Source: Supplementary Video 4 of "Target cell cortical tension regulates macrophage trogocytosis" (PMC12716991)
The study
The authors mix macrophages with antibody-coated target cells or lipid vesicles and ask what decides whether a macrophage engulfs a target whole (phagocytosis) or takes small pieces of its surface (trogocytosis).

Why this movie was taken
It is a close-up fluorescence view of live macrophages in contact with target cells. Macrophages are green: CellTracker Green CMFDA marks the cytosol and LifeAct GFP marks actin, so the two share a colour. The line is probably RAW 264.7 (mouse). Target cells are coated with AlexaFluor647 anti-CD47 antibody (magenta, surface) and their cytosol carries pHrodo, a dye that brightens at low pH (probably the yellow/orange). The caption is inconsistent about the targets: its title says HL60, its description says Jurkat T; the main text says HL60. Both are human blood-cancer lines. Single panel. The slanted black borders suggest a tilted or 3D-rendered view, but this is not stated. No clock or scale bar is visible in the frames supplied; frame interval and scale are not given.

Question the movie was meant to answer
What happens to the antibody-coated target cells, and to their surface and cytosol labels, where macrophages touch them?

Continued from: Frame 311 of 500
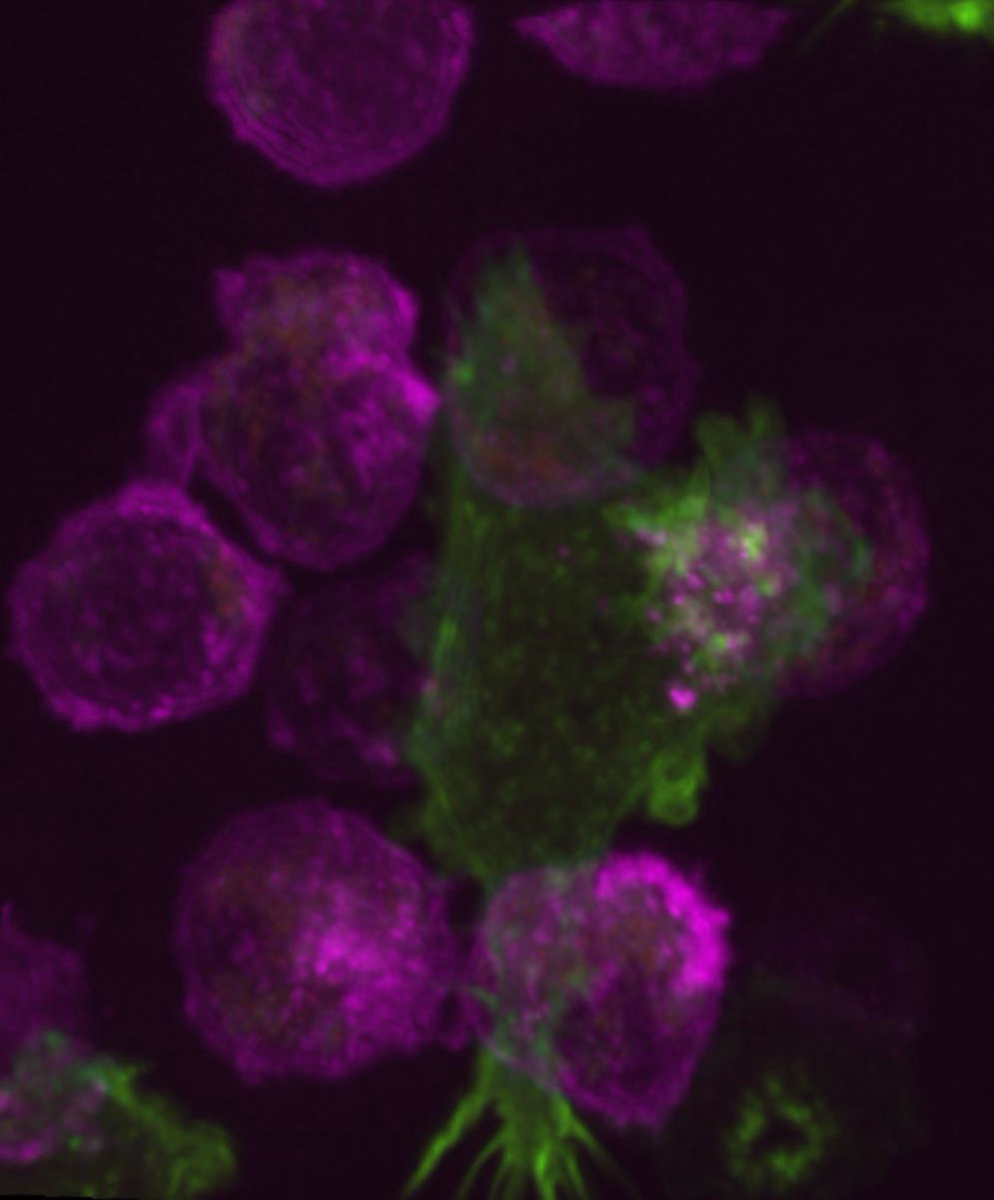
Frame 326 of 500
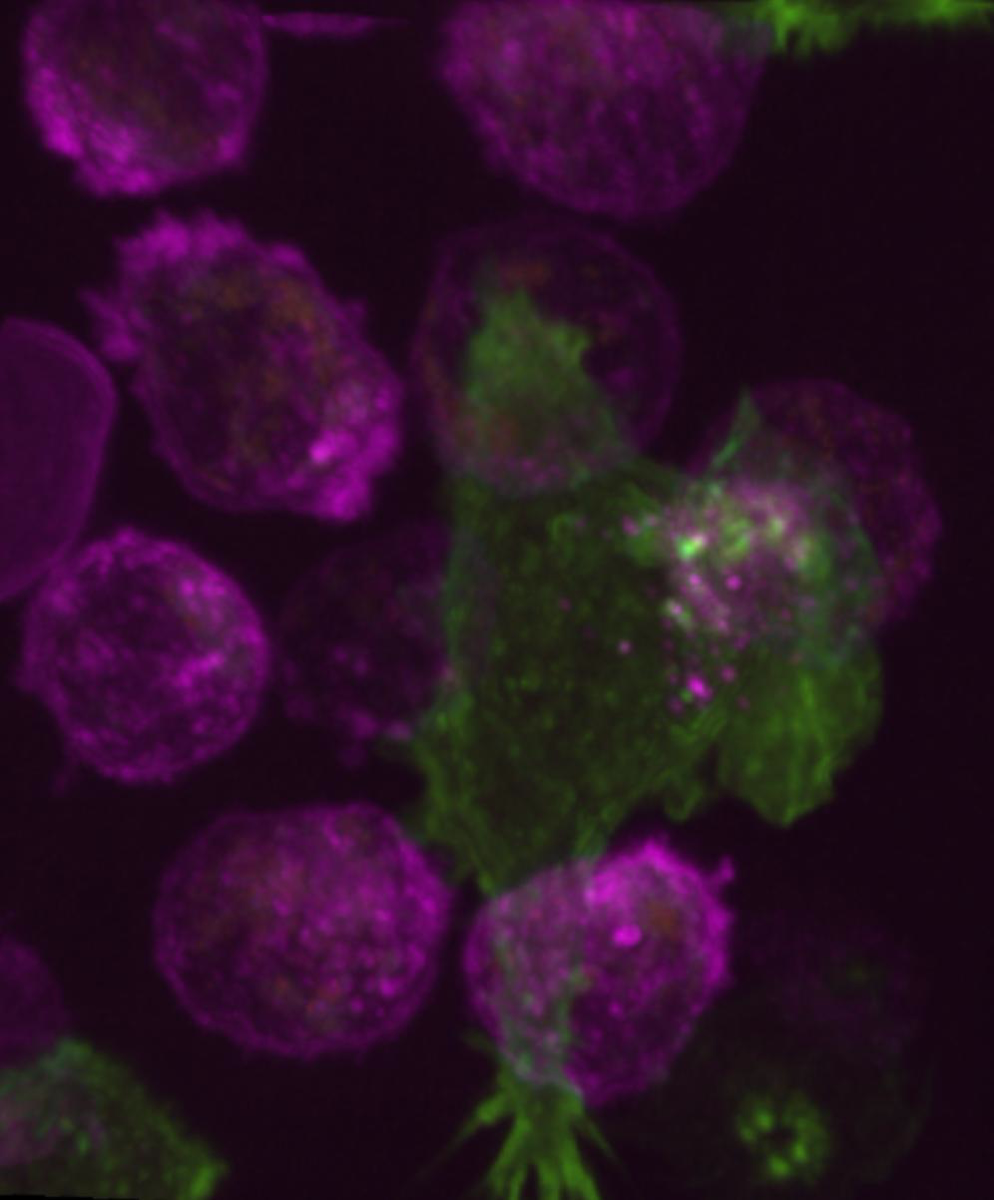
The macrophage keeps pulling at its most engaged target while pushing out a new lamella beside it, in two remodelling steps. The small hollow lobe gives way to a hazy protrusion, which spreads into a broad, LifeAct/CMFDA-positive fan, supporting a ruffle over a captured bite. The fan reaches past the target rather than around it, and the far rim stays exposed, so cup closure is still unsupported.

At the contact, actin condenses beside the antibody clumps and then redistributes. The large marginal anti-CD47 dot shrinks slightly but persists, with several small, round dots around it, and a few others lie well over the macrophage body, clear of the target's outline. They are good bite candidates, although no severing is seen and they could sit on the surface. None carries clear pHrodo signal.

The fan on the newer target shortens and blunts. An ungripped neighbour replaces its rounded lobes with antibody-rich ruffles at both ends, so targets drive some of their own membrane reshaping.

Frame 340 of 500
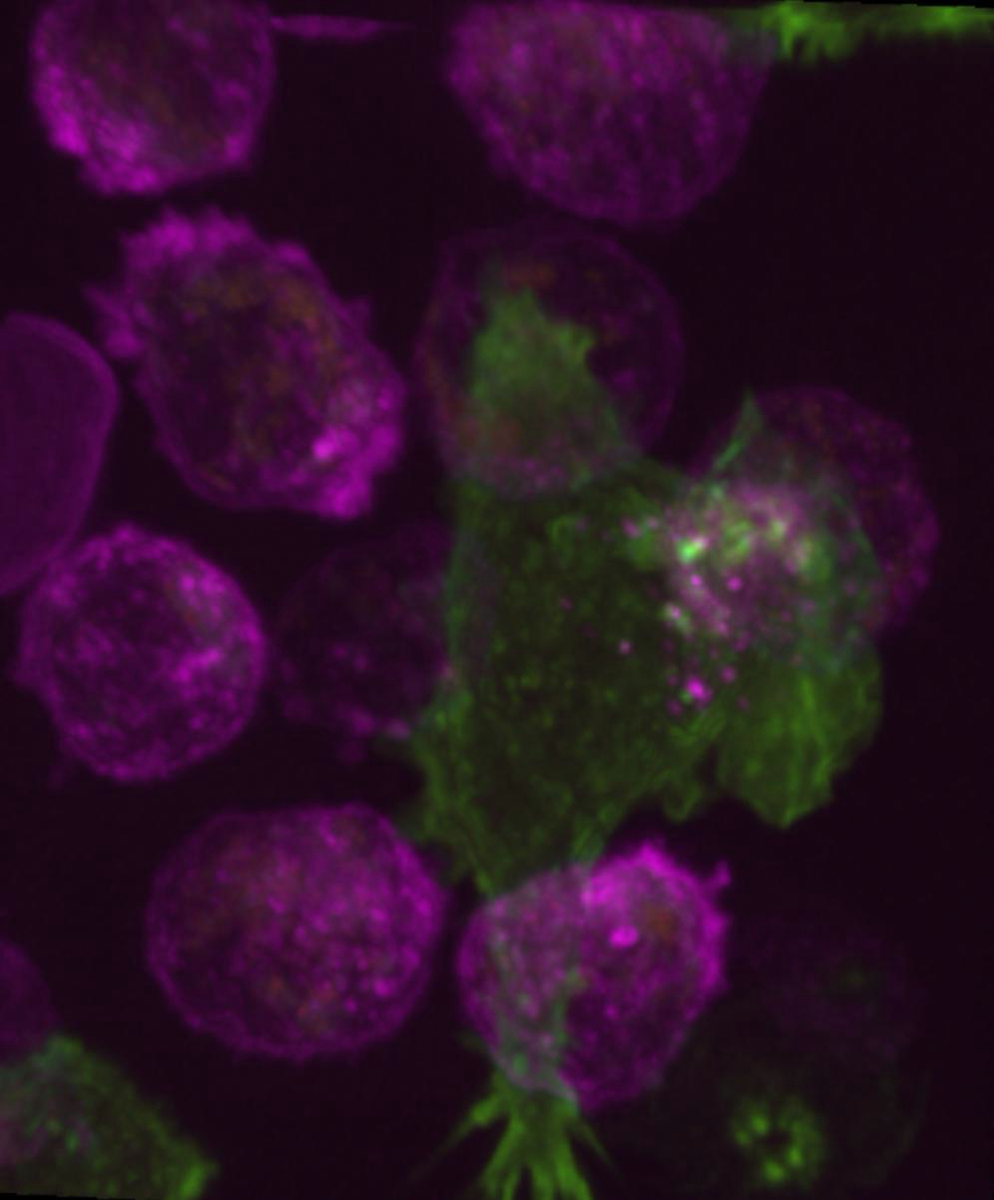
The macrophage and its targets show no visible remodelling here. Actin and antibody patterns persist at every contact while the whole group turns slightly, so playback is probably paused again and this stillness says nothing about whether pulling or uptake has stalled.

The turn does say something about where the small anti-CD47 dots lie. They keep pace with the macrophage's own actin spots, whereas the far surface of the most engaged target shifts several times more. The dots therefore share the macrophage's depth rather than belonging to target membrane far above or below it. Whether they are inside the cell or stuck to its surface remains open, and none shows clear pHrodo signal. The most engaged target still has its far rim exposed, and the lamella beside it still reaches past rather than around it, leaving partial cup and local biting unresolved.

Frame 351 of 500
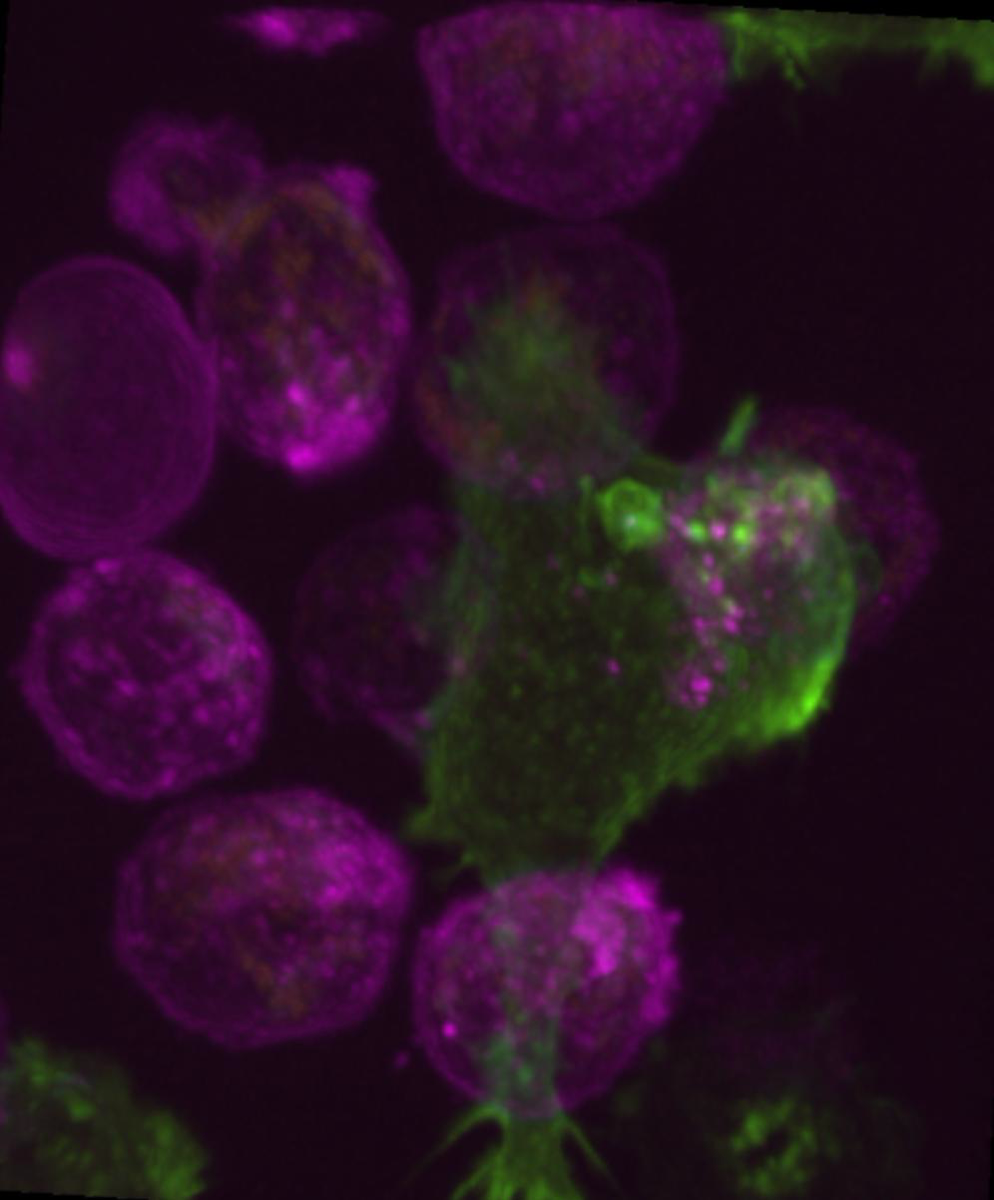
The macrophage draws its side lamella in against the most engaged target and concentrates actin there, in one remodelling step followed by a probable playback pause. The broad fan gives way to a smooth, curved sheet with a dense LifeAct/CMFDA edge, now following the target's side rather than reaching past it. This could be a partial cup or a folding ruffle; the far anti-CD47 rim remains outside.

At the contact, antibody separates into discrete dots interspersed with actin spots, as local pulling would produce. A bright actin ring appears at the adjoining margin, where small antibody dots lay a step earlier, and it now surrounds one anti-CD47 dot. This is the clearest sign so far of the macrophage wrapping a small piece of target membrane in actin, though in projection the dot could lie above or below the ring. Other anti-CD47 dots remain over the macrophage body, without clear pHrodo.

The fan on the newer target turns diffuse, from thinning or defocus. The ruffled, ungripped neighbour elongates, with antibody capped at one end and an apparent bulging lobe at the other, although that lobe could be an overlapping cell.

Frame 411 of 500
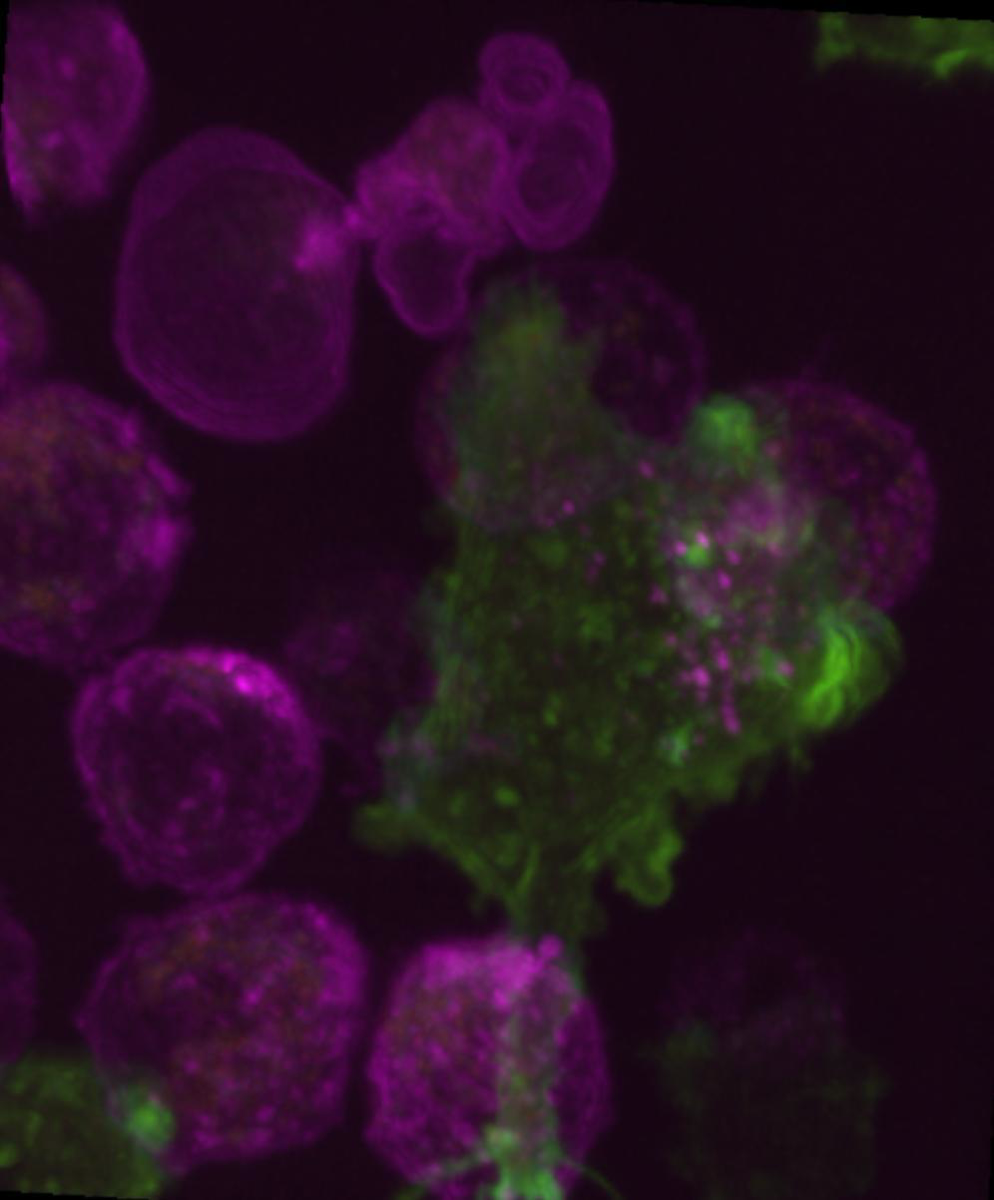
The macrophage unfolds its actin sheet from the most engaged target instead of completing a cup. The smooth, dense LifeAct/CMFDA edge frays into spikes, then rebuilds as a folded ruffle beside the target and a rounded lobe at its other shoulder, while the far anti-CD47 rim becomes more exposed. This supports my ruffle reading over a partial cup. The bright actin ring first shrinks around its anti-CD47 dot, then disperses while small antibody dots remain beside it. A bite that is wrapped in actin and then sheds its coat would look like this. Elsewhere in the cluster, hollow actin folds briefly surround other bright dots.

Anti-CD47 dots become more numerous over the macrophage body, but none is seen to sever or carries clear pHrodo. Two bright antibody-positive particles also float free beside the target, so some dots could have been picked up from the medium.

A badly blebbed target drifts in beside the macrophage. Its neck joins the large, smooth, antibody-lined sphere I had treated as a separate cell; that is probably a giant bleb, with little pHrodo inside and an easily deformed outline. Such ballooning suggests a dying cell, with no macrophage grip visible. A second macrophage places an actin spot on another target, probably a new foothold.

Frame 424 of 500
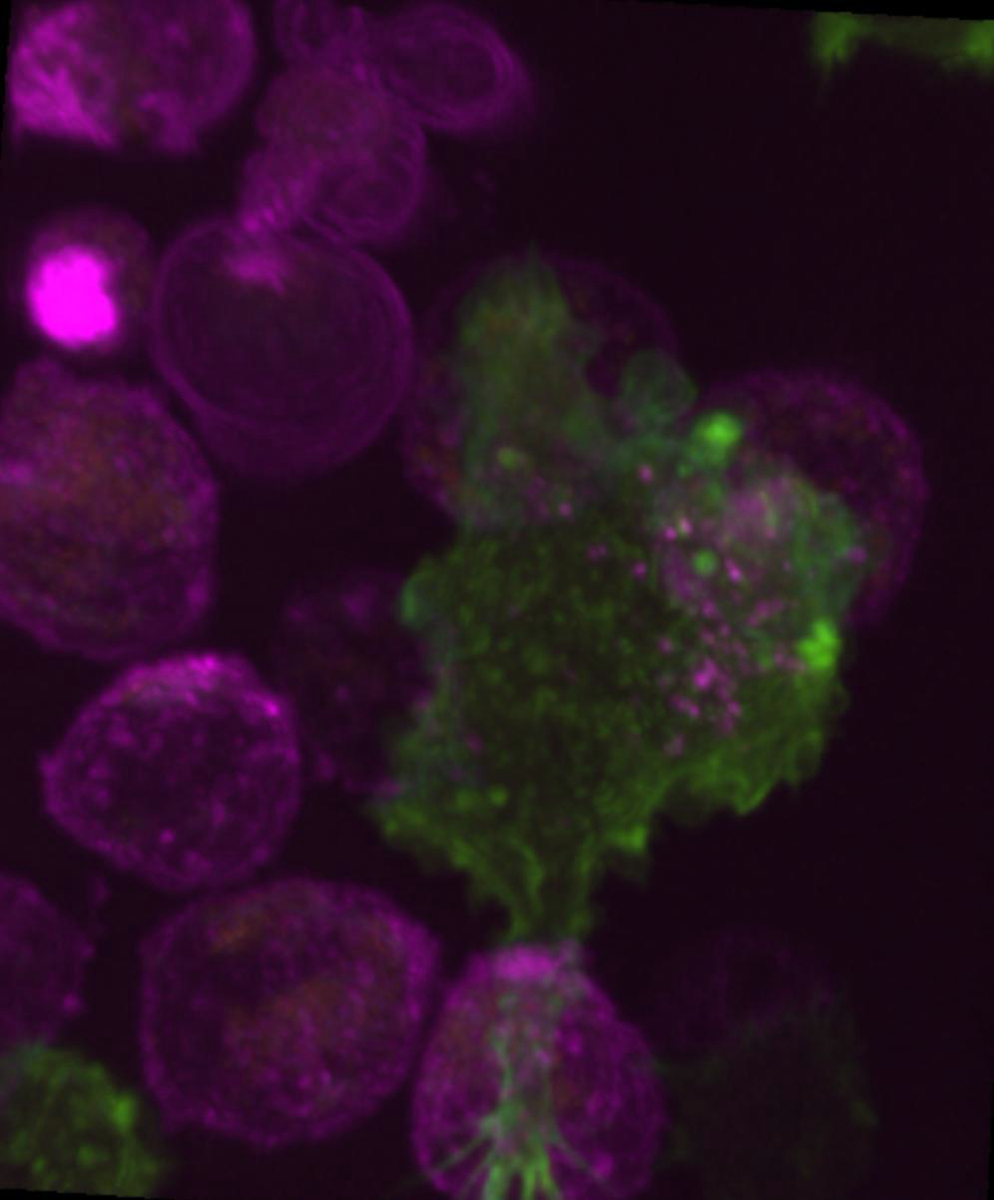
The macrophage folds its ruffles back down and keeps working the most engaged target through small actin foci, all in one late remodelling step. The folded ruffle and the shoulder lobe shrink to compact LifeAct/CMFDA spots, while a thin actin veil spreads over more of the target's near face. The far anti-CD47 rim stays exposed, so again no cup closes. The antibody dots persist but are rearranged, several over the macrophage body without clear pHrodo. Their persistence after the ruffle collapses suggests they are not simply folds carried by it, though whether they are severed remains unproven. A hollow actin lobe appears between this target and the newer one, probably another ruffle.

The patched target tapers beneath the macrophage's neck, with antibody concentrated at the tip, perhaps from local traction. The second macrophage's actin spot is gone, so that foothold was probably transient.

Away from any macrophage, the giant bleb rounds up, showing its compliance. A small target filled with intense antibody signal appears beside it, probably a dead, leaky cell rather than a product of biting.

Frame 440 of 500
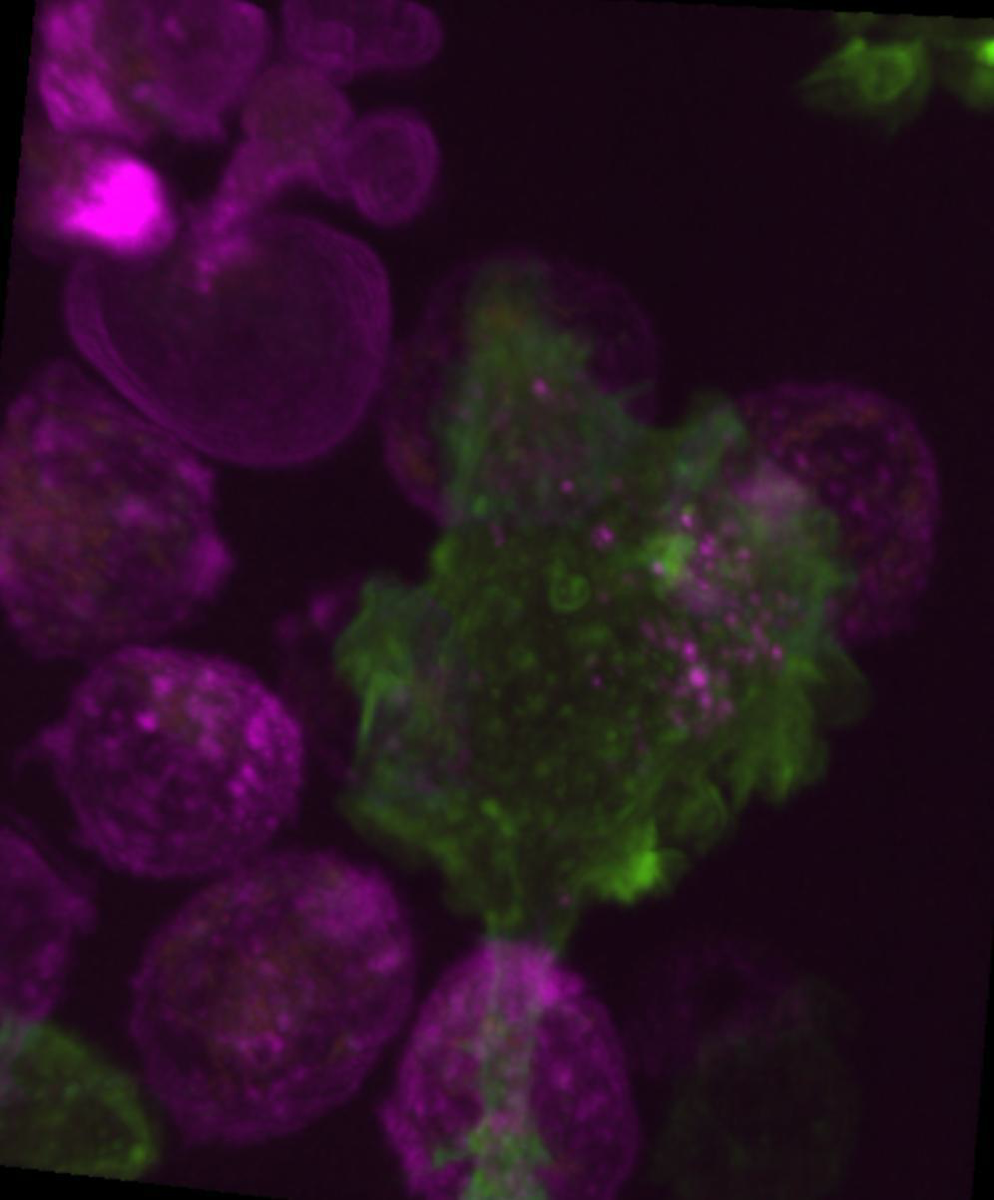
The macrophage turns its margin over to ruffling while its anti-CD47 dots spread farther across the cell body, in two remodelling steps separated by a hold. The compact actin foci at the most engaged target disperse first, and a curled ruffle rises near the neck. That ruffle then condenses to a bright actin patch as overlapping lamellae fan out below the target. The far rim stays exposed, so there is still no cup.

Several anti-CD47 dots now lie well away from the dense cluster, some toward the newer target. This scatter fits bites carried off from the contact, though some may come from the newer target, and none is seen to sever or carries clear pHrodo. A small actin ring over the mid-body holds no clear antibody, so it is probably macropinocytic. The hollow lobe between the targets disappears, as a ruffle would.

On the opposite flank, a lamella stiffened by an actin bundle spreads over the dim target. Away from the macrophage, the giant bleb dents at its neck and then partly rounds again, so it remains compliant.

